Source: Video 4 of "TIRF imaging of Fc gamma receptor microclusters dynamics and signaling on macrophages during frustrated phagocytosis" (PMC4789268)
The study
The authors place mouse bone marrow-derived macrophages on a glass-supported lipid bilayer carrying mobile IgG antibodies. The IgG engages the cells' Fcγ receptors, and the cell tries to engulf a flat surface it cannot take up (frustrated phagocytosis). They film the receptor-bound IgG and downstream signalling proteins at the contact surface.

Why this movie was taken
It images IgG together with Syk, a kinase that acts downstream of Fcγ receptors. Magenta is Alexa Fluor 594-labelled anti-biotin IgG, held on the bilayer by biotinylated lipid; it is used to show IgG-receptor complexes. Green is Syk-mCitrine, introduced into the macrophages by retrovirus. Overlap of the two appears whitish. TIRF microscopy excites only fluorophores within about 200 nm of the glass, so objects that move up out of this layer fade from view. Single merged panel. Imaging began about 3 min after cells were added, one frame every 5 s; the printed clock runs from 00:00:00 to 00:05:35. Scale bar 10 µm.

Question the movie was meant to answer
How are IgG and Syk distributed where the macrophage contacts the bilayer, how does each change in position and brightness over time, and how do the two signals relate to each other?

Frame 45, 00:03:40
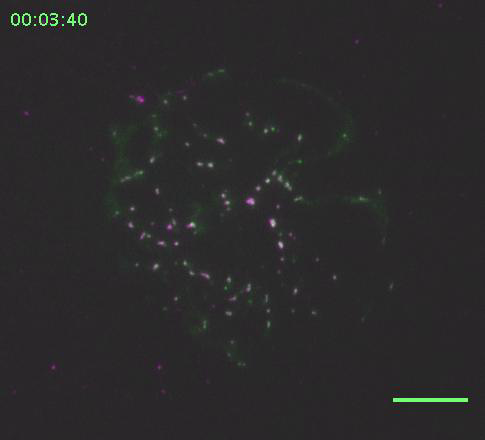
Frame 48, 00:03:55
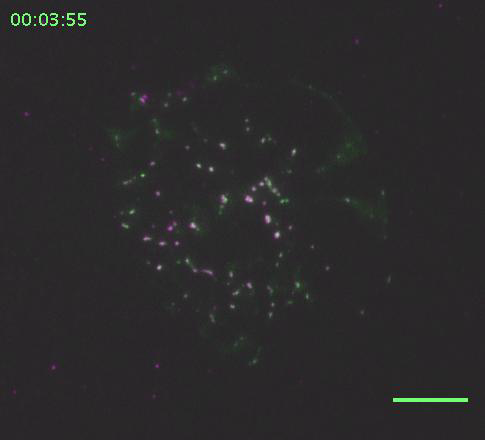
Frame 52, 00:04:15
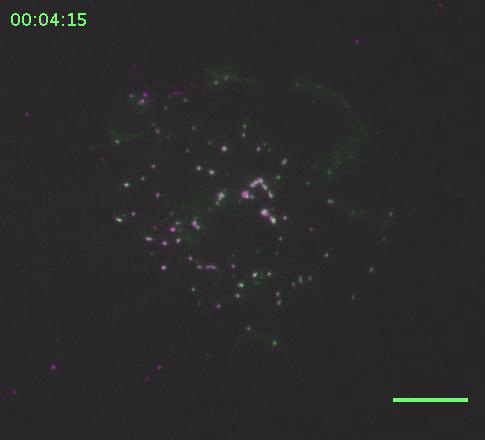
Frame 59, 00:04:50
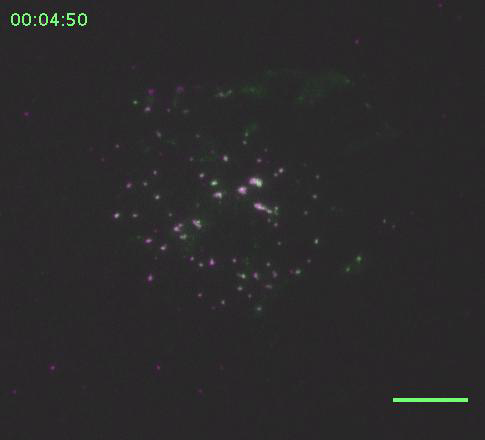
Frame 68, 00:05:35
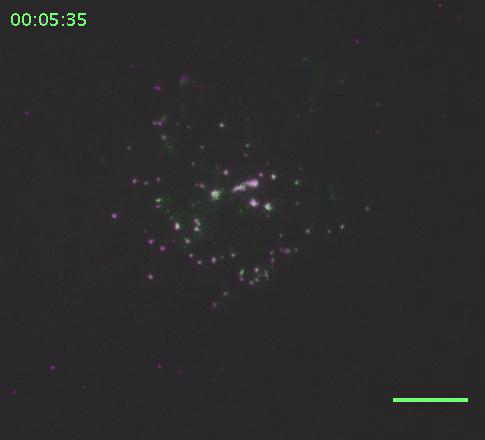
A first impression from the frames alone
An old, parked, IgG-rich cluster becomes strongly Syk-rich late, while Syk elsewhere declines. Seen: a spot that creeps only about 1.5 µm from 03:40 to 05:35 looks IgG-rich around 03:55-04:15, is near balanced by about 04:45, and is clearly Syk-rich from about 04:55 to 05:25 with no comparable haze around it. The notes do not follow it. Its near-immobility makes its identity fairly secure and argues against a newly arrived Syk-rich cluster, though a small arrival merging with it is possible. Established: Syk docks on doubly phosphorylated ITAMs. Inference: receptors in an old cluster can be rephosphorylated, or freed from a phosphatase, minutes after leaving the margin, so Syk content may behave as a reversible switch rather than a decay clock. This could be new.

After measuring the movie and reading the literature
One old receptor cluster regains Syk late
In one filmed cell, one nearly motionless cluster of antibody-bound receptors (1 of 49 followed, the strongest case) gained about three quarters more of the signalling protein Syk late on while its antibody signal stayed level; the authors already report that Syk comes and goes on such clusters, and a small second spot beside it leaves the cause open.

What was not tested comes first: whether the receptors were phosphorylated again. No phospho-ITAM reporter, photobleaching or inhibitor movie exists, and no other movie of the paper contains Syk, so neither the mechanism nor repetition between cells can be tested.

The observation concerns 1 cluster in 1 cell. It creeps 1.3 µm between frames 45 and 68 and has the largest late Syk/IgG gain of 49 in-cell tracks. Its Syk signal goes from 1105 (frames 53-59) to 1937 (frames 60-64) with IgG at 1197 and 1146; the valid off-cell control varies by 120-150. Haze hardly changes. Syk had dipped before, recovered, jumped, and partly fell back. This is fluctuation, not a one-way clock.

Colour is coarsely compressed; in frames 58-59 it is absent from the cluster's block. The fine colour sequence the first reader described is therefore unreliable, but brightness rises 40% at the same frame, so the step survives.

How general is it? Among 30 tracks with steady IgG, 6 gain Syk, 9 lose it and 15 do not change by more than 0.3 log2; over all 49, 9 gain and 21 lose. Loss is commoner, as the authors say, though summed Syk fell only 5%. Gains on old clusters occur in a minority.

The cluster was not left alone. In frames 60-63 a fainter lobe is fitted 0.31-0.37 µm away, merging by frames 64-65 (visible). No spot was approaching within 2 µm beforehand. This partly meets the first reader's own refuter, a merging spot. Yet comparable lobes occur in 9 of 48 other tracks, and none of the other 8 Syk-gaining tracks has a lasting one. So a lobe is neither rare nor needed for a Syk gain; its coincidence with this step remains unexplained. Docking in place is the somewhat better reading (50%) over arrival and coalescence (33%).

The nearest paper opened is the source itself. It states that Syk oscillates on individual clusters 'despite a constant fluorescence signal from IgG' and attributes this to repeated phosphorylation and dephosphorylation; Fig. 3e-g plots it for one cluster. Figs. 2 and 4 contain no Syk. The 'reversible switch' is thus the authors' own conclusion. Left as new is one late, large step with a lobe of unknown composition, in a compressed movie: ordinary, and of low interest until uncompressed two-channel data show whether the lobe carries IgG.

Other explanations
1. A small Syk-rich, IgG-poor body appears or drops into the TIRF layer beside the cluster and coalesces. For: lobe in f60-63 closing by f64-65, abrupt onset, IgG not rising. Against: nothing detected within 15 px in f55-59; the main lobe brightens too, 97 to 126 in the one-spot fit and about 124 in the two-spot fit; comparable lobes occur in 9 of 48 other tracks, and in none of the other 8 Syk-gaining ones for 3 frames. The lobe's colour is unresolved by the chroma. About 33%.
2. Reshaping or splitting of the cluster, with axial movement. For: it was elongated in f41-46, and its width at f60-62 (1.60-1.71 px) lies near the median of other spots (1.57). Against: axial approach should brighten IgG, which stayed level. About 10%.
3. Codec colour artefact for the whole effect. For: quantised, sometimes zero chroma. Against: luma rises 40%; green persists f60-64 and f66-68. About 5%.
4. Local haze: surround rises only 1-4 levels. About 2%.
5. IgG loss with flat Syk: excluded for this cluster, contributes in id5.

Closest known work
PMC4789268 (the source; the only paper opened): same phenomenon and same inference, Syk oscillating on clusters with constant IgG. Left over: a late step above the cluster's earlier Syk level (1 cluster) and a lobe that appears with it; neither is claimed in the passages and figures read.
PMC7928370, PMC12872395, PMC8175083, PMC4276840, PMC3135164: title and opening only, not opened; Syk or ITAM-receptor signalling, the parts shown do not describe late Syk regain on a single old IgG cluster. Six searches gave nothing closer.

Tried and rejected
Candidate id5 (1.5 µm creep): smaller shift, partly from falling IgG, in the left group with haze. id11: sits next to and touches a neighbour. A sliding-window test ranked id10 second of 44, the first being an IgG loss; with IgG-only detection id10 was fourth of 76, the three above starting from floor-level green. Frame-to-frame SD of the log2 ratio over all tracks is large, 0.39, so only sustained changes are used. Videos 5/6 give many large rises with that test, as expected for patchy signals, so they are no control for Syk. Most off-cell controls in a check had x and y swapped; only (159,367) is valid. My earlier statement that four other tracks gained Syk was wrong: those were ratio rises, one of them with both signals falling; a check replaces it.

